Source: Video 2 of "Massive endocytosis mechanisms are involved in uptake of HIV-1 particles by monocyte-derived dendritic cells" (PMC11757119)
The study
The authors use live and fixed-cell confocal microscopy to ask how dendritic cells take up HIV-1 particles, which bind the membrane receptor CD169/Siglec-1. The cells are grown from human blood monocytes and matured with LPS. Instead of infectious virus, they use virus-like particles made of HIV-1 Gag fused to eGFP.

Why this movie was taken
It is part of the basic description of uptake, with no inhibitor mentioned. Cells on poly-L-lysine-coated dishes were pulsed with particles on ice for 15 min, washed, and filmed straight afterwards at 37°C and 5% CO2. Green is the particles (Gag-eGFP); red is a CellTracker dye filling the cell, used to show cell volume. There is one panel: a 3D reconstruction of spinning disk confocal z-stacks made in Fiji. Frames are 2 min apart, and the printed clock runs from 0 to 70 min. No scale bar is visible in the frames supplied.

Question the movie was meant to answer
Where are the particles relative to the cell over time, and does their distribution change, and if so how and when?

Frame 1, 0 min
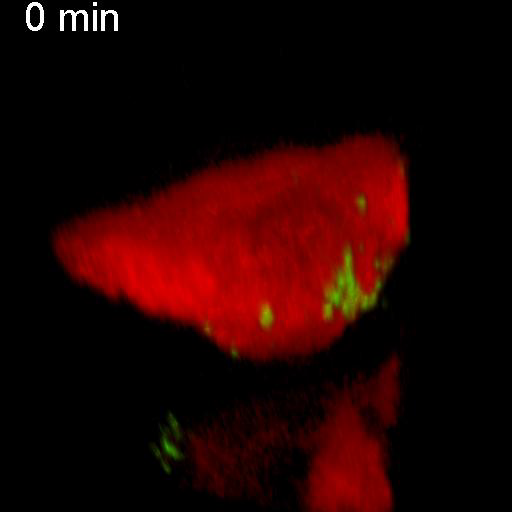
A mature monocyte-derived dendritic cell is meeting HIV-1-like particles. LPS maturation raises CD169/Siglec-1 on such cells, and in other work this lectin binds the ganglioside GM3 in the particle membrane, so capture needs no viral envelope protein (PMC4356592, PMC3525531). Mature dendritic cells are known to gather captured virus into a sac-like compartment that stays reachable from outside (PMC2515344). The ice pulse lets particles bind while endocytosis and actin-driven movement are largely stalled; warming to 37°C releases that block, and the movie asks where the bound particles then go.

The cell is seen from the side. In the paper's companion cross-section of the same cell, a faint line, probably the dish surface, runs along the margin away from the neighbour, so that margin faces the dish.

At 0 min the load is uneven. Gag-eGFP forms an irregular patch of many small spots near the broad end, with a few puncta elsewhere, while the tapered end is almost bare. The broad end is probably cut off by the edge of the imaged volume, so its true shape is unknown. In the cross-section the patch lines the cell margin, which fits surface binding; depth cannot be judged from the projection alone. A neighbouring cell carries its own cluster just beyond its dye-filled edge, perhaps on thin, poorly filled membrane. The patch may reflect uneven binding or some clustering before filming began.

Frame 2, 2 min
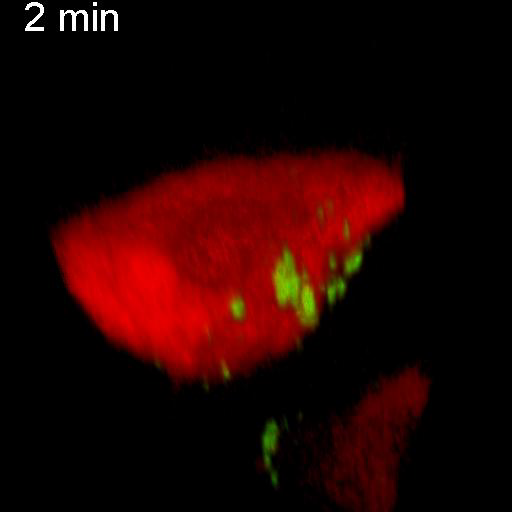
Within two minutes of warming, the dendritic cell is changing shape, as expected once the actin cortex regains its dynamics, and the bound particles stay on the same side of the cell. The formerly tapered end is now broad and full. A dimmer, rounded zone, probably the nucleus, shows more clearly and has shifted within the outline, together with the Gag-eGFP patch and the lone large punctum beside it.

The patch itself looks different: its fine spots now appear as two dense clumps, with a string of separate puncta along the adjacent margin. Particles linked to CD169 could be gathering as the membrane moves, but a turn of the cell or of the reconstructed view would regroup the spots in the same way. The neighbour's cluster shifts in the opposite direction, which fits such a turn or independent cell movement. Several puncta still sit at or just beyond the dye-filled edge, so much of the load is probably still at the surface, and uptake is not yet demonstrated.

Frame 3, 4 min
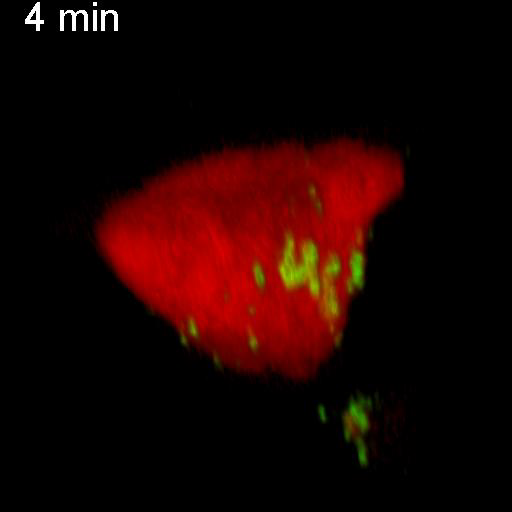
The dendritic cell keeps remodelling its cortex, probably through actomyosin contraction, while its particles stay concentrated on one side. The end far from the patch draws in, and the particle-bearing margin becomes concave between two blunt lobes. The dim nuclear zone is harder to make out, so the cell has probably also turned or changed thickness.

The Gag-eGFP patch remains several clumps. Part of the string that lined the margin now overlies dye-filled cytoplasm, while one bright cluster still sits at the edge. That could be the start of inward movement, with membrane folding around CD169-bound particles, but bulging or turning of the cell would look the same in projection. Small puncta persist along the lower margin, so the load has not been swept into one site.

The neighbour's body has almost left the imaged volume. Its cluster has moved too, and now overlaps faint dye, supporting attachment to a thin part of that cell.

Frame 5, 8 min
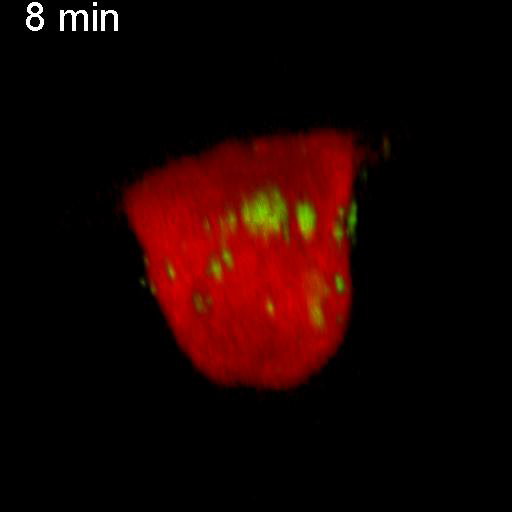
The dendritic cell is redistributing its particles toward the side facing the dish while it pulls in its lateral lobe and rounds up. It is not yet reducing them to fewer clusters: separate Gag-eGFP spots stay numerous, at about 20 to 25 from 4 to 8 min. Locally, the branched clumps of 6 min become one broad, rounded cluster with a compact one beside it, but these hold only about a third of the spot signal.

The load has split into two groups. One moves toward the dish; in the companion cross-section it goes from about 4 µm above the dish line at 6 min to 2 µm at 8 min. The other, a diffuse-looking cluster on one flank, stays nearly 8 µm away. The other flank's puncta shift toward the dish-facing end too, so former edge spots now overlie the body. The difference between the groups argues against simple rotation of the whole cell. Flow of particle-bearing membrane is a likely cause, although lobe retraction would also carry surface particles along.

Puncta remain scattered on both sides, and one lies beyond the upper corner beside faint dye, probably on a thin part of the cell spread on the dish. In the cross-section most small puncta sit on the cell outline, so much of the load is probably still at the surface. The neighbour's cluster has left the view, so its loss says nothing about uptake.

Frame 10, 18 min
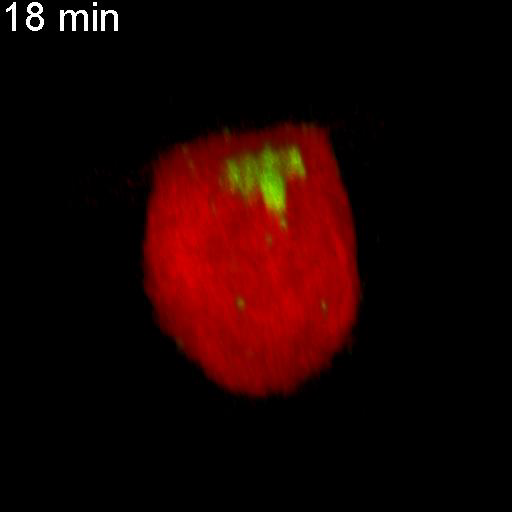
The dendritic cell sweeps its scattered particles into one cap on its dish-facing side; the real gathering happens in this interval. By 12 to 14 min the puncta form a row across the cell, 1 to 1.5 µm from the dish line in the companion cross-section. The row then narrows from both flanks until, at 18 min, most Gag-eGFP sits in one connected mass. Separate spots fall from about 25 at 10 min to about 10 at 18 min. The row could be a ring seen from the side: in fixed mature dendritic cells, virus-like particles and CD169 form a ring within 4 µm of the basal membrane after 30 min, before a single compartment forms (PMC10065798).

The flank cluster arrives separately. It stays about 7.5 µm from the dish until 12 min, then travels at more than 1 µm per minute, trailing a thin strand, and joins the row by 16 min. Its brightening at 14 min does not mark its assembly, because the cross-section shows it already dense from 6 min; it probably emerged from behind dye-filled cytoplasm. It lies 1 to 2 µm inside the dye-filled outline there, unlike the small puncta on the edge, so it may sit in a fold or an internal carrier.

Rotation explains this poorly, since particles converge from both sides while a small punctum in the far half moves little from 14 to 18 min. Actin-driven cortical flow, as in receptor capping, is probable; actin is not labelled here. Whether the cap is on the surface, in a fold or enclosed remains unresolved.

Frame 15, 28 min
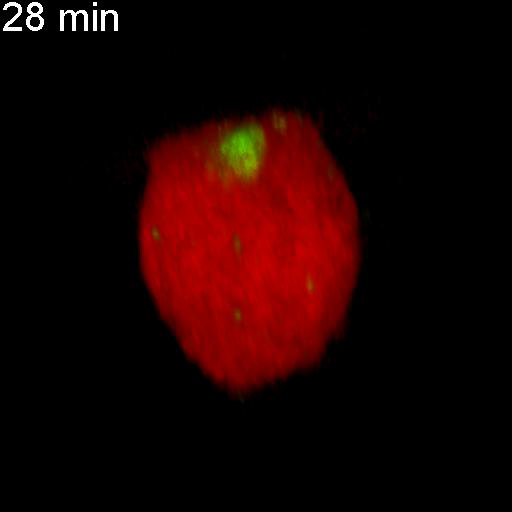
The dendritic cell is now compacting its cap rather than recruiting much new material to it. At 18 min the Gag-eGFP mass has several prongs and a bright core nearly 5 µm wide; by 28 min the core is under 3 µm wide. By 20 min the outer prong has drawn into the bright central lobe, leaving a dimmer lobe alongside. The two persist to about 26 min, then close up into one rounded cluster with a faint fringe by 28 min. The companion cross-section shows the lobes side by side until they abut, so they meet rather than merely overlapping in the view. Particle-bearing membrane is probably being packed into a smaller area or a shared fold, which fits the early sac-like compartment described in mature dendritic cells.

The cap signal also dims, so part of its apparent shrinkage could be bleaching or attenuation, but the meeting of the lobes cannot be explained that way.

The cluster stays against the same dish-facing end, and its inner end draws back toward the dish, so compaction here is not deep internalisation. A few puncta remain over the body and at the margins, changing position between frames; they cannot be followed individually with confidence, and no steady stream toward the cap is evident. The opposite end meanwhile becomes more pointed, so the cortex is still remodelling.

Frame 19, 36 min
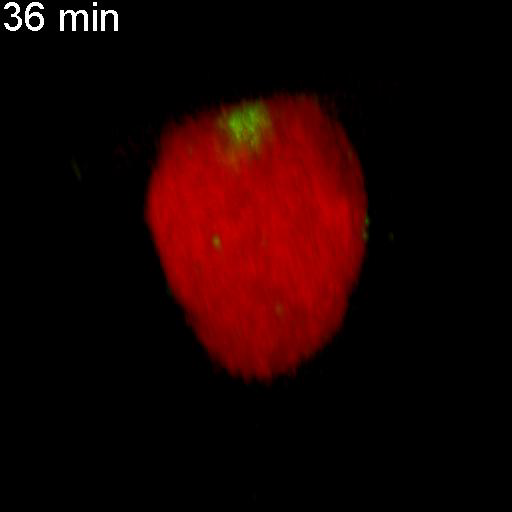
The dendritic cell now maintains its cap rather than reshaping it much: from 28 to 36 min most Gag-eGFP stays against the dish-facing end while the cell body narrows toward the opposite end. A small punctum beside the cap moves closer by 30 min and is no longer separate at 32 min, so it probably joined, a late, minor addition to the main sweep. Holding the particles here probably requires cortical actin or a membrane fold that limits their spread.

The cap does not become progressively tighter. At 36 min it looks dimmer and more granular, with a faint fringe toward the cell body. Most of this dimming comes in the single step from 34 to 36 min, while the cap's area in the companion cross-section hardly changes. That fits a change in depth or viewing better than steady bleaching or loss of particles, and it is not evidence of degradation. The cap still reaches the cell edge, so surface-connected storage remains plausible and deep internalisation unproven.

Sparse puncta over the body appear and fade between frames, while others sit at or beyond the lateral margins by 34 to 36 min, perhaps on thin processes. A small fraction therefore remains outside the cap.

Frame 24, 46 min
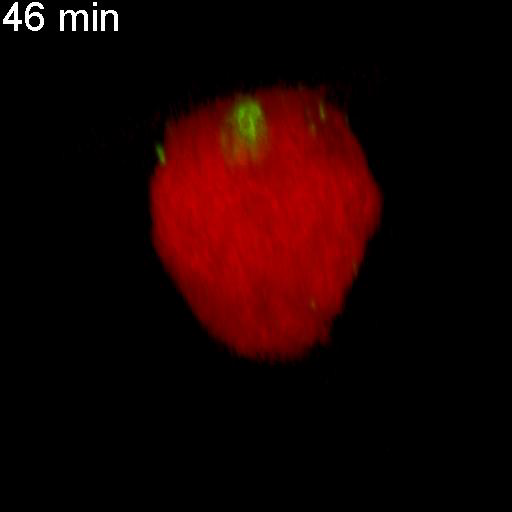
The dendritic cell is delivering stragglers to its cap. A punctum over the body moves toward the cap from 36 min, slowly at first and with its longest step, about 2 µm, between 42 and 44 min. By 46 min it is no longer separate and has probably joined. A particle cluster seen just off one flank at 38 min reaches the margin by 40 min, then appears to follow the cell outline toward the dish-facing end, at about 1 µm per minute. Puncta on the opposite flank also move toward that end, while one near the far end shows no net movement toward the cap.

This convergence argues against whole-cell rotation. Movement along the edge fits surface-bound particles carried by cortical actin flow; for the punctum over the body, microtubule transport of an endosome remains possible.

The cap stays at the cell edge. Its bright core becomes narrower and smoother, with a dim fringe toward the body. Its overall signal is slightly higher from 38 to 44 min but ends close to its 36 min level, so the few arrivals have not visibly enlarged the store. Whether it is enclosed remains unresolved.

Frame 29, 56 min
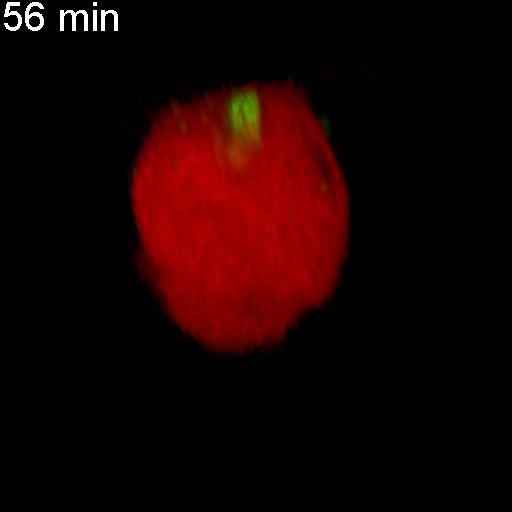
The dendritic cell is still drawing stragglers into its cap, now from both flanks along the flattened, dish-facing end. The two puncta on one shoulder step toward the cap fastest between 46 and 50 min. By 52 min only a small spot remains against the cap's edge, and by 56 min it is no longer separate, so both have probably joined. On the opposite flank, the marginal cluster crosses onto the dye-filled body by 50 min and advances beside another faint punctum. Both then stall after 52 min, short of the cap, and dim, perhaps through a change in depth or bleaching.

This opposed movement toward a nearly fixed cap again favours cortical flow of particle-bearing membrane over cell rotation. The stall suggests that transport is uneven or that the particles meet local resistance.

The cap itself is changing shape. Its core stays at the cell edge, while its dim tail reaches further into the body, from about 4 µm deep at 46 to 48 min to about 5 µm at 56 min. The companion cross-section shows a similar lengthening, about half a micrometre away from the dish, with no detachment from the dish-facing side. Particles may be filling or deepening a fold or compartment, although thickness changes or a slight tilt could contribute. Spots appearing briefly along the sides cannot be linked to the flow.

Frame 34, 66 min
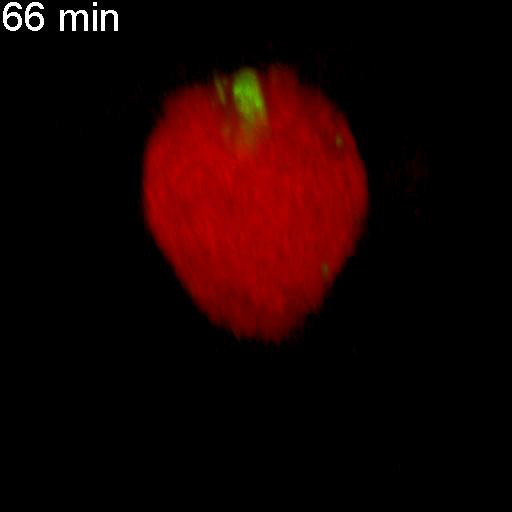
The dendritic cell is still collecting particles along its surface. On one flank, a spot rounds the shoulder toward the dish-facing end from 58 to 64 min, then is lost before reaching the cap. Another moves the same way along the margin from 62 to 66 min, at more than 1 µm per minute. A third appears at the tapered end at 58 min and creeps up the edge; the spot higher on that side at 66 min may be the same one after a much faster step.

On the opposite flank, the stalled puncta move again: two advance, draw together and form a short streak beside the cap, still separate at 66 min.

Motion along both margins toward a nearly fixed cap supports cortical flow of CD169-bound particles. The cap now lies at a shallow notch. It stays long and narrow, with its tail still about 5 µm deep after a slight further extension around 62 to 64 min. This shape fits a deepening surface fold or pocket. The dye channel does not confirm one: the projection is only slightly dimmer beside the core, and the companion cross-section shows no clear loss of dye at or around the cap. Whether the store is open or sealed therefore cannot be told.

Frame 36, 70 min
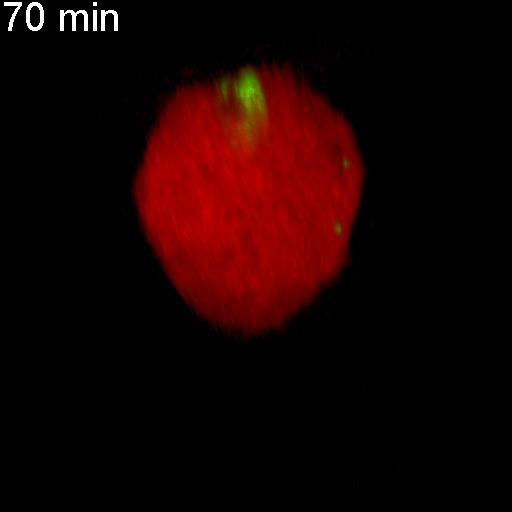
The dendritic cell is still carrying single particles toward its cap at the end of the movie. On the flank with marginal spots, the leading punctum steps toward the dish-facing end by 68 min and is lost by 70 min, well short of the cap, so its arrival is not shown. A faint spot first visible behind it at 68 min and the one nearer the tapered end then both advance, taking longer steps by 70 min. Their similar, parallel motion fits a shared cortical flow, although the margin also bulges and smooths here, so shape change may contribute.

Across the cap, the streak of two stragglers shortens and sits slightly closer, but a narrow gap of weak Gag-eGFP signal still separates it from the core. The inward tail persists without advancing in these 4 min.

Overall, scattered particles became one store against the dish-facing side, mostly by 18 min, with slow additions and a modest inward lengthening afterwards. A surface-connected fold or sac remains the likeliest reading; an open fold, a sealed compartment and CD169's role are not distinguished here.

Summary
A mature dendritic cell captures HIV-1-like particles at its surface, in other work through CD169 binding particle gangliosides, and can gather them into a store that stays connected to the outside (PMC4356592, PMC2515344). Here the cell, seen from the side, starts with an uneven load: a Gag-eGFP patch near its broad end plus scattered puncta. After warming it pulls in its lateral extensions. By 8 min the load has split: one group moves toward the dish-facing side, another stays on one flank, and many puncta remain separate. From about 12 to 18 min the particles converge from both flanks, and the flank cluster moves in at more than 1 µm per minute, forming one cap against the dish-facing side. The cap compacts by 28 min. From 36 to 70 min stragglers still move toward it, often along the margins, and some probably join; the cap also becomes narrower and reaches about 1 µm further inward. Cortical actin flow carrying particle-bearing membrane is the likeliest mechanism. Actin is not labelled here, but blocking actin polymerisation prevents virus concentration in mature dendritic cells in other work (PMC2515344).

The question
The movie clearly shows the distribution changing in this cell: patchy and scattered at 0 min, divided into groups but still dispersed at 8 min, mostly in one cap by 18 min, and compact at 28 min. The cap then persists to 70 min while a few particles are added, and two puncta still form a separate streak beside it at the end. The main change is therefore a sweep to one pole within about 18 min, then slow collection. The companion cross-section of the same cell shows that this pole faces the dish.

It does not settle whether particles are inside the cell. The cap stays at the edge, although its tail slowly lengthens inward. The cross-section places it within the outline but continuous with the dish-facing side, and no surface marker separates an open fold from a sealed compartment.

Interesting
1. The cap's inner end deepens from about 4 µm at 28 to 42 min to about 5 µm from 56 min, while its core narrows. This could be a fold turning into a pocket, but there is no clear dye exclusion around it. I am fairly confident of the lengthening, less of its meaning. In other work an impermeant dextran reached the compartment (PMC2515344); adding dextran at successive times here, with electron microscopy of the same cell, would show when it is open.

2. Particles travel unevenly. The flank cluster stays put until 12 min, then crosses several micrometres in 4 min, and it lies 1 to 2 µm inside the outline in the cross-section, whereas most small early puncta lie on it. Two stragglers stall after 52 min, then advance. Flow may be intermittent, or the cluster may move by a different route. I am confident of the timing, less of the cause. Faster imaging with membrane and actin reporters would help.

3. The cap forms on the dish-facing side. In other work CD169 is enriched in the lowest 3 to 5 µm of mature dendritic cells, and particles there form a basal ring before a single compartment (PMC10065798), so adhesion may set the site and the early row may be such a ring. In the paper's third movie, another cell gathers particles in a crescent on its lateral edge, mostly between 30 and 45 min, so site and pace probably vary. The link to adhesion is a guess; comparing suspended and adherent cells, with and without particles, would test it.

